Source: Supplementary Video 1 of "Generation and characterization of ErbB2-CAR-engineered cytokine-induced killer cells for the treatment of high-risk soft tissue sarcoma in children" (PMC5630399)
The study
The authors grow cytokine-induced killer (CIK) cells, a mixed human immune population of T, T-NK and NK cells, from the blood of healthy volunteers. They use a lentivirus to give them a chimeric antigen receptor (CAR) against the surface protein ErbB2, and compare them with unmodified wild-type (WT) CIK cells in tests against tumour cells.

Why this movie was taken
It is the test on tumour cells growing attached to a dish. RH30 cells (human alveolar rhabdomyosarcoma) were plated in flat-bottom wells for 4 to 6 h and washed, then CIK cells were added at two per tumour cell. Left panel: ErbB2-CAR CIK cells; right panel: WT CIK cells. Magnification 200x; the scale bar length is not given. The clock between the panels counts hours of co-incubation, 0 to 21. The whole image is green; the paper names no marker for this movie, and the green looks like a tint of transmitted light rather than fluorescence. The CAR vector also carries eGFP.

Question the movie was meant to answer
What happens to attached RH30 cells, and to the CIK cells around them, over time with each type of CIK cell?

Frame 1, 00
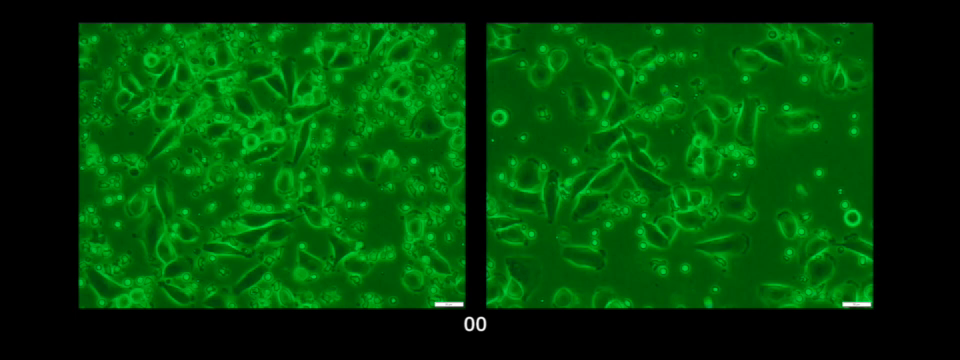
Two cell populations share each well: RH30 rhabdomyosarcoma cells, gripping the plastic through their adhesions, and the much smaller, non-adherent CIK lymphocytes that have just settled among them. A CIK cell kills by touch. It crawls over a target, forms a synapse and releases perforin and granzymes, which drive the target into death. From other work, WT CIK cells recognise tumour cells largely through NK-type receptors such as NKG2D; the CAR adds direct triggering by ErbB2. The experiment asks whether that extra trigger makes killing of attached tumour cells faster or more complete.

At hour 0 the RH30 cells look intact in both wells: most are spread into spindles or polygons with smooth, refractile edges, so their adhesion and cytoskeleton are holding. A few large, rounded, bright-rimmed cells are probably dividing or not yet spread, though early damage is possible. CIK cells are small, bright and round, mostly single, some already touching tumour cells, which may be only chance settling.

The CAR field starts more crowded, with more small cells and granular material between the tumour cells, so the fields are not matched and each is best judged against its own start. Contrast is transmitted light, so eGFP cannot identify CAR-bearing cells here.

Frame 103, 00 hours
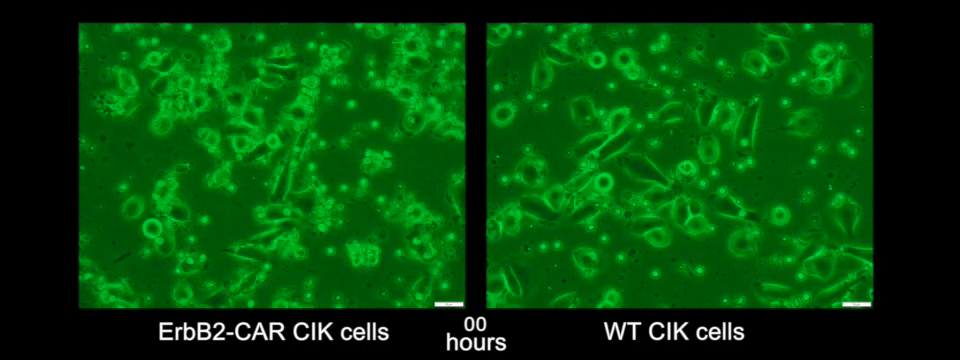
CAR CIK cells have moved from scattered contact to massed attack within the first hour, since the clock still reads 00. They gather on RH30 cells in tight clumps while the plastic between empties. Several spindle-shaped tumour cells that were well spread are now shortened, rounded or buried under lymphocytes, so their adhesions are giving way. CAR binding to ErbB2 probably arrests the crawling cells at synapses, and activated LFA-1 would hold them to the target and to each other. Granzyme-driven caspase activity could then dismantle the tumour cytoskeleton, but without a death marker, rounding alone does not prove killing. Some clumping may be lymphocytes sticking to one another, helped by the denser start.

WT CIK cells remain mostly single, with only small groups on targets, and many RH30 cells stay spread. More RH30 cells there are round and bright-rimmed than at the start, which could be division, loosened adhesion or early NK-receptor-driven injury. The difference so far is one of engagement and speed, not of final outcome.

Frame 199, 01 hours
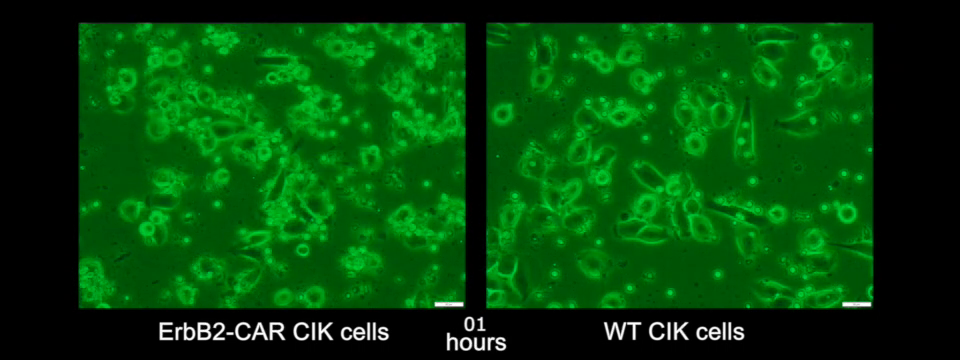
CAR CIK cells are now holding their targets rather than gathering on them, and RH30 cells are losing their grip under that sustained contact. The long paired spindles mid-field shorten and distort over the hour until lymphocytes crowd what remains. Attack does not stop the cell cycle, however: beside a clump at the left, a smooth RH30 sphere splits into two similar round cells that stay paired, most likely mitosis. An isolated clump changes shape as its small cells rearrange but lasts the hour, which suggests prolonged contact, probably helped by the CAR. In other solid tumour cells, sublethal perforin damage from several T cells can add up to death (PMC8410835), but no lysis can be made out inside the clumps.

In the WT well RH30 also responds, more unevenly. Several central spindles have shortened or rounded, some with a few CIK cells on them, while other tumour cells stay spread, including one long spindle with a CIK cell on it. Contact alone therefore has not yet made that cell retract. Elsewhere at least two large round cells become lasting pairs of similar halves, probably completing mitosis, which supports division as one cause of the rounding noted earlier. Many WT CIK cells remain single.

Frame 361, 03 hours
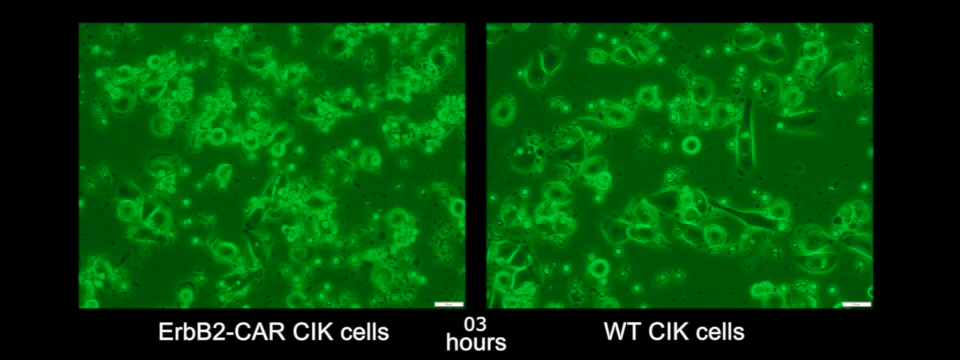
CAR CIK cells keep most RH30 cells under group attack, but the clumps are mobile rather than fixed. One large mid-field clump packs tightly around hour 2, then opens by hour 3 to show lymphocytes beside a rounded tumour cell and a few narrow, elongated outlines. Another, isolated clump loosens and scatters, leaving a rounded body behind. Lymphocytes may be detaching and re-engaging as serial killers do in other systems, though drifting clumps would look similar. Some RH30 cells remain elongated, so adhesion is failing cell by cell.

In the WT well, RH30 fates diverge. The long central spindle extends further, and another stays spread with CIK cells on it, so their cytoskeletons still work. Two smooth spheres, one low in the field and one at the right, each split into a pair, so mitosis continues beside CIK cells; the right-hand daughters swell into broad, rounded outlines as they begin to flatten. At the left, a tumour cell instead balloons into a blistered, granular outline with small cells on it. Membrane injury from perforin or apoptotic blebbing would do this, but so could ordinary blebbing, so WT killing is possible here and lysis remains unproven.

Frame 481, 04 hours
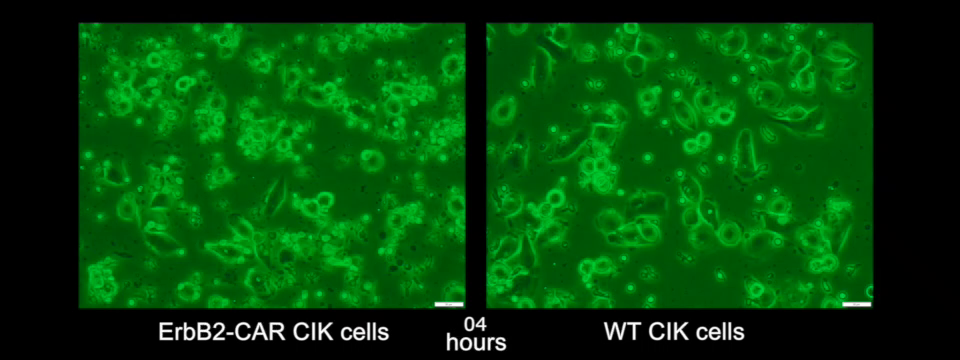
CAR CIK pressure still does not stop the RH30 cell cycle: a tumour cell at the edge of the large mid-field clump rounds into a smooth sphere, then splits into two similar round cells by hour 4. That is most likely mitosis, so this cell still had a working spindle and contractile ring despite touching killers. The clump beneath it loosens and spreads, while lymphocytes stay on a neighbouring rounded tumour cell. The narrow outlines nearby prove to be the edges of one RH30 cell, now a spread diamond, and several other spindles stand exposed. Attack is heavy but killing is incomplete.

In the WT well, at least three round RH30 cells also become pairs, strengthening division as a cause of rounding. The long central spindle, however, abruptly retracts, perhaps from immune injury, migration or mitotic entry. The blistered cell at the left gives way to elongated outlines, so its blistering may have been reversible, although a neighbour could have replaced it.

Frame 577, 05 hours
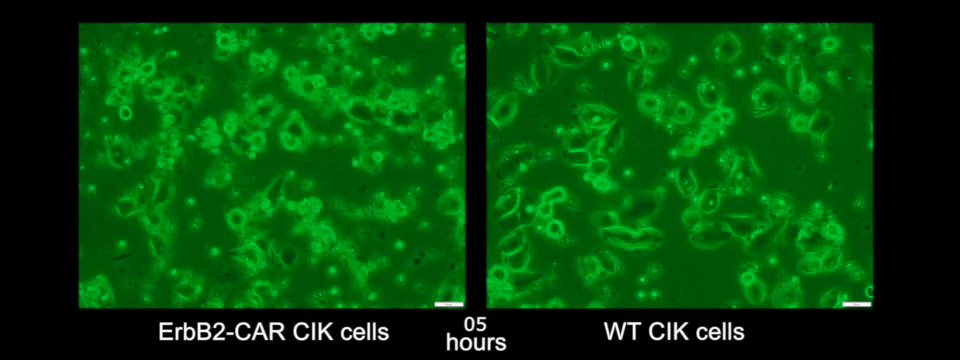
CAR CIK cells keep a small killer on one solitary, rounded RH30 cell throughout the hour, while the tumour cell's sharp refractile rim fades to a faint outline and its passenger, probably a lymphocyte, stays bright. Leaking cytoplasm after perforin attack would lower the cell's refractive index this way, but so would flattening or a focus shift, and nothing here separates them. In other solid tumours, perforin damage from a single T cell is often reversible (PMC8410835), so fading alone is not death. The newly divided pair is soon lost beneath a granular lymphocyte clump, so completing mitosis gave no escape from attack. The nearby diamond-shaped RH30 cell narrows to thin strands as lymphocytes gather at its base, probably because its adhesions are failing.

WT CIK cells leave more RH30 adhesion working. Rounded tumour cells low in the field give way to spread, elongated outlines, and others beside a central clump do likewise, while one bright round cell at the left pinches into a peanut, probably cytokinesis. Yet another upright spindle shrinks and becomes granular with small cells on it, so WT attack may still injure individual targets.

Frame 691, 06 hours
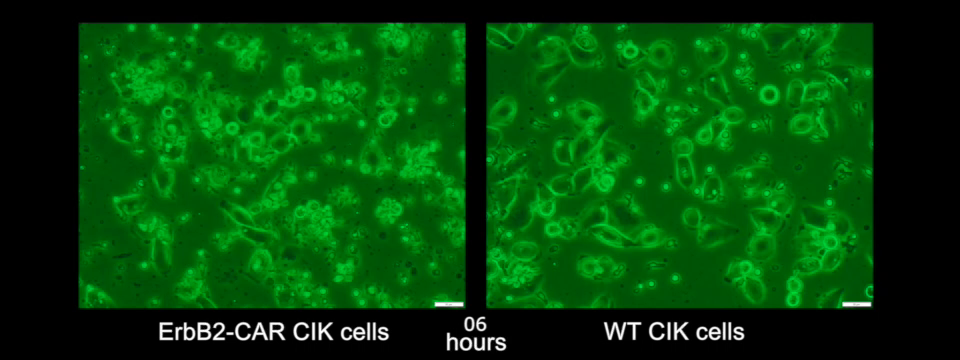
CAR CIK cells keep redistributing among targets, and some RH30 cells prove resilient. The faint solitary cell with its attached small cell becomes a clear triangular outline with a drawn-out process by hour 6, so its fading was recoverable and its cytoskeleton still works despite contact. Near the centre, a cell rounded for about an hour is replaced by two adjoining, well-anchored spindles, probably re-spreading. Elsewhere, lymphocytes bunch into a band, then shift away as a compact clump, leaving a bright, rounded cell, probably RH30. Its neighbouring lens-shaped tumour cell shrinks to a thin strand beside clustered lymphocytes, consistent with failing adhesion, though they may hide part of it. Attack continues, but lysis remains unproven.

In the WT well, two round RH30 cells become pairs, one low in the field and one at the left, probably by mitosis, while the peanut-shaped cell beside the latter gives way to partly spread outlines. Another cell at the right rounds into a smooth, bright sphere, perhaps entering mitosis. WT CIK cells nonetheless crowd tumour cells at the lower left more densely, so group engagement is not exclusive to the CAR.

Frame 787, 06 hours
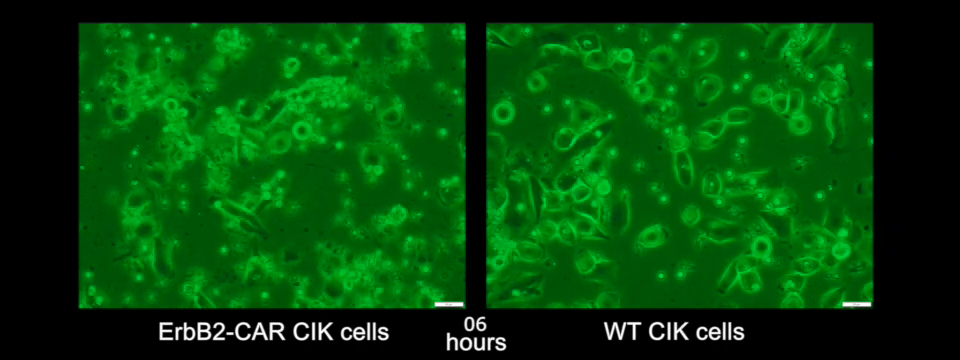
CAR CIK clumps now behave as travelling aggregates, not fixed attacks. The dense clump beside the triangular RH30 cell leaves it and joins the crowded cells above, while the large mid-field clump moves away and exposes two round cells where the hour-4 daughter pair had been buried, perhaps those daughters. These shift together, then disappear beside another clump, leaving bare plastic. They have evidently lost anchorage, through injury or incomplete re-spreading after division. Clump size is therefore a poor measure of attack, since lymphocytes may mainly be holding each other, probably through LFA-1. The triangular cell keeps its place but draws into an oval with small cells at its base, and a rounded neighbour flattens, so contact is still not promptly lethal. Another spread RH30 cell rounds into a bright sphere, from mitotic entry or injury.

In the WT well, the bright sphere at the right divides early and its daughters begin spreading, confirming mitosis, while two more spheres form, one low and one at the left edge. The lower-left lymphocyte crowd shrinks to a knot at the edge and leaves elongated RH30 outlines, so that group engagement did not clear the tumour cells.

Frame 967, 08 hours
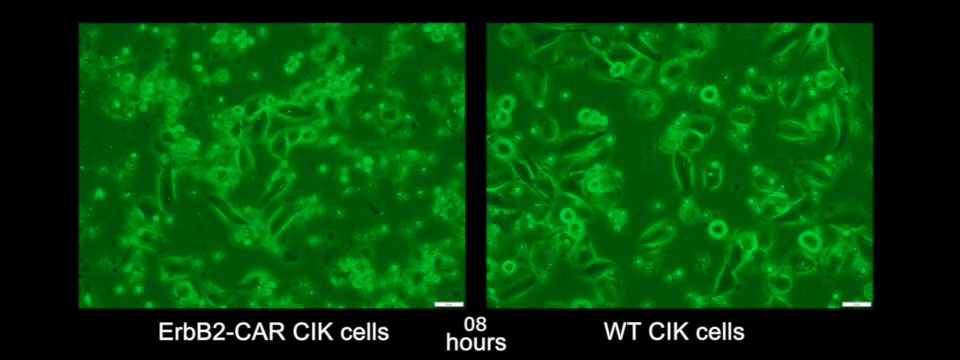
CAR CIK cells are still contacting tumour cells without stopping their division or spreading. The bright RH30 sphere I left open as mitosis or injury splits into two similar round cells during hour 7, so it was mitotic; by hour 8 the daughters look less rounded. As the lymphocyte band nearby loosens, elongated RH30 outlines emerge. Beside the central clump, more spindles are exposed or newly extended, with small cells still at their bases, so their adhesions and cytoskeleton still work. The solitary oval cell that has carried lymphocytes since hour 3 fares worse: its outline fades again until only small round cells can be made out. Lysis or detachment is possible, but this same cell faded and recovered before, so it may only be flattened beneath its lymphocytes.

WT CIK cells restrain RH30 less visibly. Two bright spheres on the left and one low in the field divide in turn, and others round up, probably entering mitosis. Spread cells persist beside mostly single lymphocytes, including the central spindle carrying a small cell, so contact alone still does not predict death.

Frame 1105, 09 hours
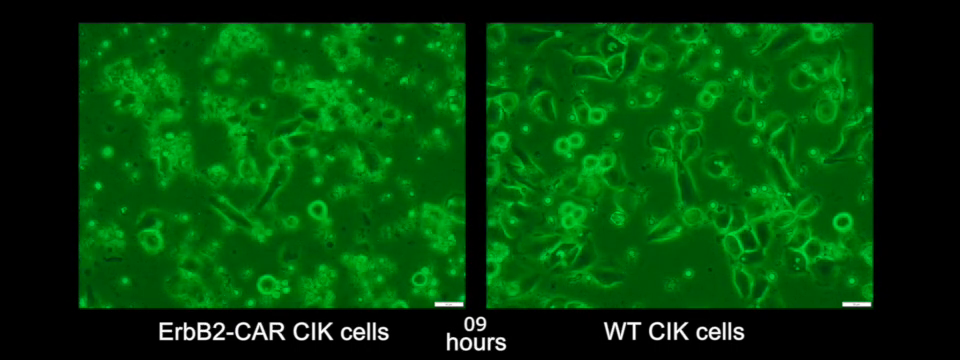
CAR CIK cells are again failing to hold RH30 in one state: a tumour spindle leaves its neighbour near the centre, shortens to a stubby block, widens to an oval and ends as a small, sharp-rimmed sphere, with few lymphocytes touching it. Its adhesions and cytoskeleton have been taken down in order over about an hour, which fits mitotic entry, though earlier immune injury could produce the same retraction. Its smooth, refractile rim argues against lysis so far. Two more round cells, probably RH30, stand out below, one carrying small cells. Where the solitary cell seemed lost, a dark, elongated body with lymphocytes on it appears again, either that cell re-spreading or another taking its place. Two other central spindles remain spread, and no lysis can be made out.

In the WT well, RH30 proliferation now outpaces any visible attack. An upper sphere and one at the left each split into lasting pairs, while three spheres low on the right divide, and the cells there flatten into a contiguous polygonal patch with shared borders. Re-adhesion after division therefore works well there, with WT CIK cells mostly single.

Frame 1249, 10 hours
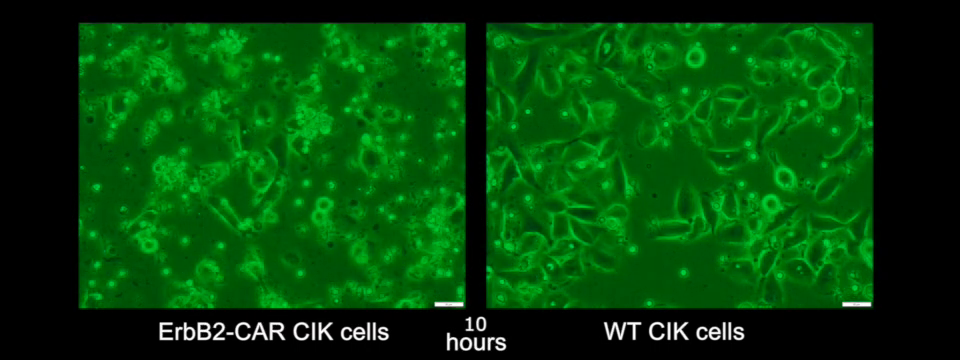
CAR CIK cells again fail to stop RH30 division. The spindle that retracted into a sphere last hour, which I left open between mitosis and injury, stays smooth and round for much of the interval, then splits into two similar round cells that remain paired at hour 10, so it was mitotic. The sphere below, carrying small cells, divides early; its pair soon gives way to irregular, partly elongated outlines with small cells on them, probably daughters re-spreading under contact. A third sphere, at the lower left, stays round with small cells attached for most of the interval, then gives way to a tight cluster with a smaller round cell, so it has probably divided too. The two central spindles keep their grip despite lymphocytes at their bases, while clumps loosen and repack nearby.

In the WT well, the round pairs at the left give way to spread spindles, and the lower-right sphere divides and its daughters flatten. RH30 now forms denser adherent patches, and three new bright spheres suggest further mitotic entry. Mostly single WT CIK cells are not visibly containing this growth.

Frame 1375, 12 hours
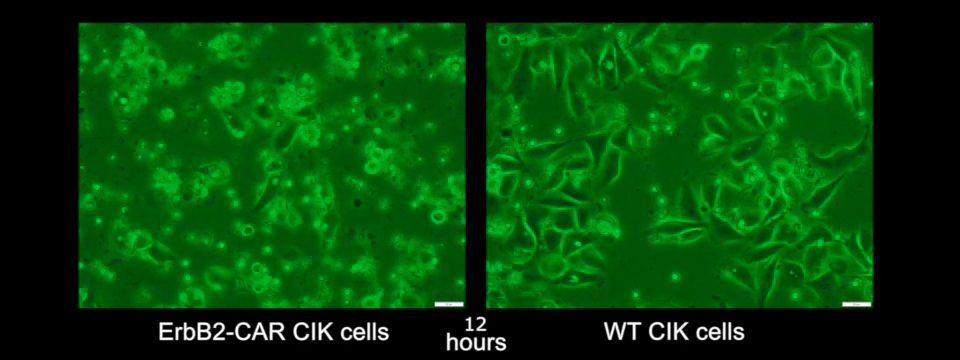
CAR CIK cells still let RH30 divide under direct contact, and some daughters re-spread there, slowly and with lymphocytes on them. A broad RH30 cell with small cells stuck to it, at the site of the long-contacted solitary cell, pulls into a bright sphere, then becomes a tight group of round cells by hour 12; mitosis is likely, although attached lymphocytes blur the count. Last hour's daughter pair is overlaid by lymphocytes, then shows as two elongated bodies lying end to end. At the lower left, the smaller round cell and its partner lengthen side by side, one into a spindle, so that division probably succeeded. One central spindle, however, is anchored and then gone within about 3 minutes, leaving lymphocytes and a small, sharp-rimmed round body by its lower tip. Crawling is far too slow for that; sudden detachment fits best. Dispersal of the right-edge clump leaves one rounded, probably tumour, cell.

In the WT well, all three bright spheres divide, one early and two later, confirming mitotic entry. The later daughters begin to flatten into the adherent patch, so RH30 attachment and growth continue despite scattered CIK contacts.

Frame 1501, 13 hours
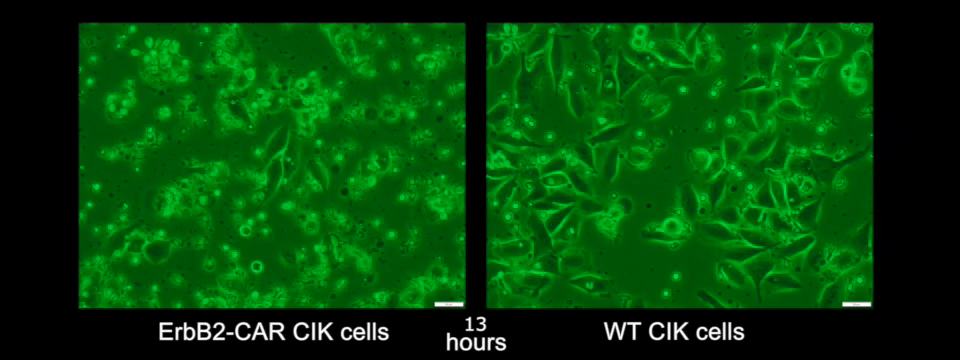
CAR CIK attack now has sharply different outcomes for neighbouring RH30 cells. The tight group of round cells from the last mitosis loses its crisp rims within the hour and becomes a granular, irregular patch. That fits membrane failure or apoptotic breakup soon after division, though lymphocytes crawling over the daughters could also hide their outlines. The two end-to-end daughters nearby spread into spindles joined by a narrow thread, probably the last bridge of cytokinesis, then part: the upper shortens into a smooth lens, while the lower keeps a spindle shape until it breaks into fragments among small cells. Sisters can evidently meet different fates. At the lower left, dividing cells do better, and three adjoining RH30 bodies are spread there by hour 13. Beside the central clump, several adjoining spindles stand out sharply, but the detached one has not returned.

In the WT well, two spheres divide, at the top and right, and a central spindle rounds up, probably entering mitosis. At the lower left, a small, bright, granular body becomes a granular cluster, more like breakup or gathered lymphocytes than division. CIK cells gather on the right-hand patch, where some RH30 outlines narrow, possibly local attack, but most tumour cells remain spread.

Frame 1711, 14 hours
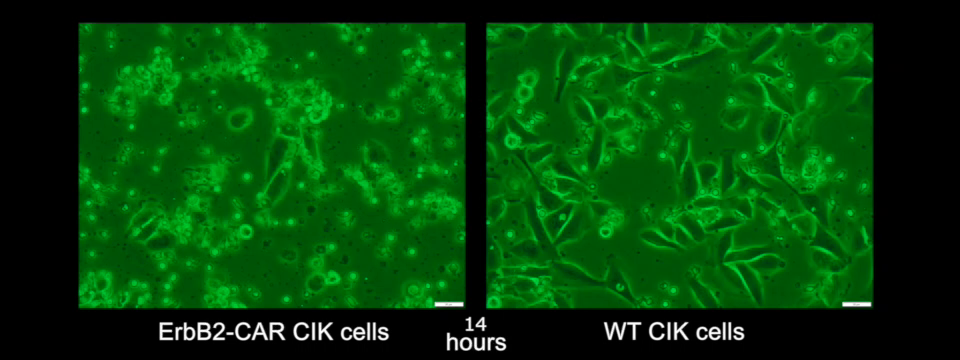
CAR CIK cells still share this well with RH30 cells that can hold their shape. The paired central spindles stay extended throughout, their common border sharp, even as lymphocytes pack around their upper ends. At the lower left, three adjoining RH30 cells also stay spread beside a lymphocyte clump, so post-mitotic cells there have kept their adhesions. A lens-shaped neighbour of the central pair fares less well: small cells settle on it and it thins to a strand lying against the adjoining spindle. To the left, another RH30 cell emerges from granular material carrying a small round cell, then loses its sharp edges and becomes granular again. That could be membrane injury or merely renewed covering, so granularity is weak evidence of breakup. Above, a compact round cell broadens into a paler oval, through swelling after injury or flattening.

In the WT well, an upper-left RH30 cell rounds, lengthens and splits into a pair, and the central sphere divides and its daughters spread into spindles. The top and right-edge pairs give way to spread cells, and long spindles extend at the left while bare plastic opens centrally, probably by migration. A rounded, granular cell with CIK cells in the right-hand patch suggests local attack, but most neighbours stay adherent.

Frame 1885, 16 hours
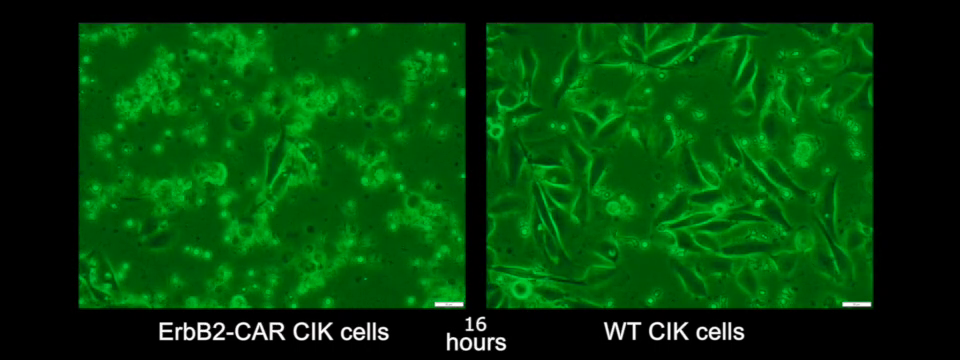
CAR CIK cells now leave few RH30 cells with a recognisable adherent shape, although some still hold. The paired central spindles stay anchored while lymphocytes pack along them and blur their upper ends. At the lower left, the group of three becomes two broad, flat bodies whose rims dim by hour 16. Membrane injury is possible, but this well also drifts out of focus and flattening lowers the rim in the same way, so dimming cannot establish death. To the right, small cells briefly ring a rounded body, then close over it. Elongated outlines appearing in the lower-left corner show that clearance is incomplete.

WT CIK cells remain scattered while RH30 lengthens and lines up into parallel spindles, probably through mutual crowding and active migration; adhesion and cytoskeleton clearly work. A new sphere at the lower left may be entering mitosis. The granular cell at the right becomes an isolated, blistered round mass as its neighbours pull away, supporting local injury, possibly by CIK cells, without wider loss of attachment.

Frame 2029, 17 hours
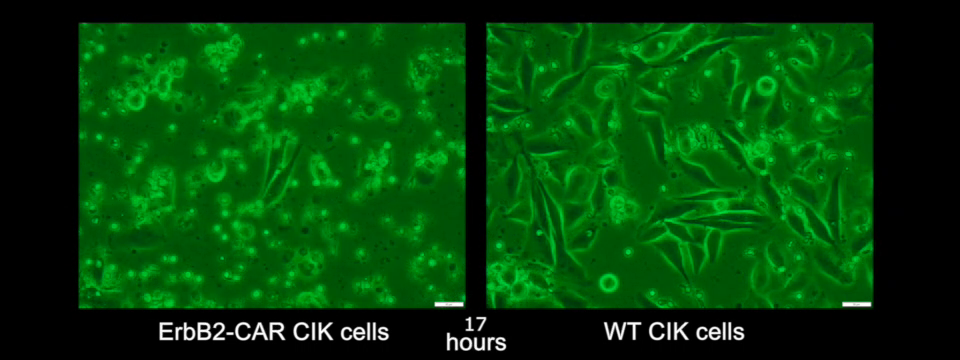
CAR CIK cells keep clumping, loosening and drifting while a few RH30 cells hold on. Single lymphocytes lie over bare plastic in the lower field, but isolated small cells are about as many as at earlier hours (roughly 35-50 per field since hour 1), so this is continued exchange rather than wholesale dispersal. The paired central spindles stay long and attached, and a lower-left RH30 cell widens and lengthens, so its adhesions work. The pair's right-hand neighbour fails progressively, pulling away and contracting into a short, isolated body with small cells at its base. Contractile cortex outlasting its adhesions would do this, from immune injury or ordinary retraction, and no lysis is visible.

In the WT well, the lower-left sphere becomes a pair, confirming mitosis, but small cells and granular material then crowd that site. The bright, granular body left of the central spindle fan stays blistered. The blistered mass at the right glides about two cell widths toward the centre, so it is unanchored, either a loosened, injured tumour cell or a lymphocyte cluster. Two new smooth spheres, low in the field and at the upper right, are probably entering mitosis, while aligned spindles persist around them.

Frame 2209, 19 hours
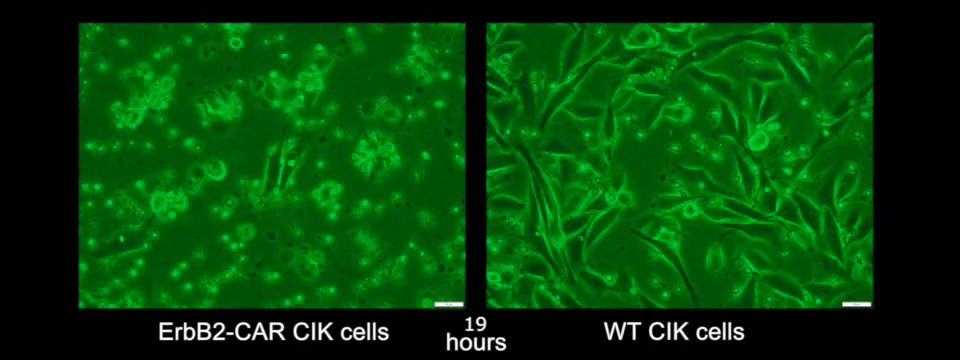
CAR CIK cells keep working on the few RH30 cells still anchored, with uneven effect. Small, bright cells settle along the border between the paired central spindles during hour 18. By hour 19 the pair is shorter but still in place, so its adhesions have not failed. Their detached right-hand neighbour rounds up, then becomes a knobbly cluster among lymphocytes, consistent with blebbing or simple covering. Two right-hand clumps fuse and compact into a rosette, supporting lymphocyte-to-lymphocyte adhesion. At the lower left, one RH30 cell sharpens and extends into a long, well-anchored spindle carrying a small bright body, so clearance remains incomplete.

In the WT well, both smooth spheres divide by hour 18 and elongated or flattened cells soon occupy their sites, confirming mitosis and probably successful re-attachment. Spread cells surround the shrinking granular body left of the spindle fan, and the lower-left granular crowd thins, so any killing there stays local. The drifting mass at the upper right rounds into a compact, bright sphere carrying small round bodies, perhaps CIK cells or blebs; its earlier blistering favours injury over mitosis.

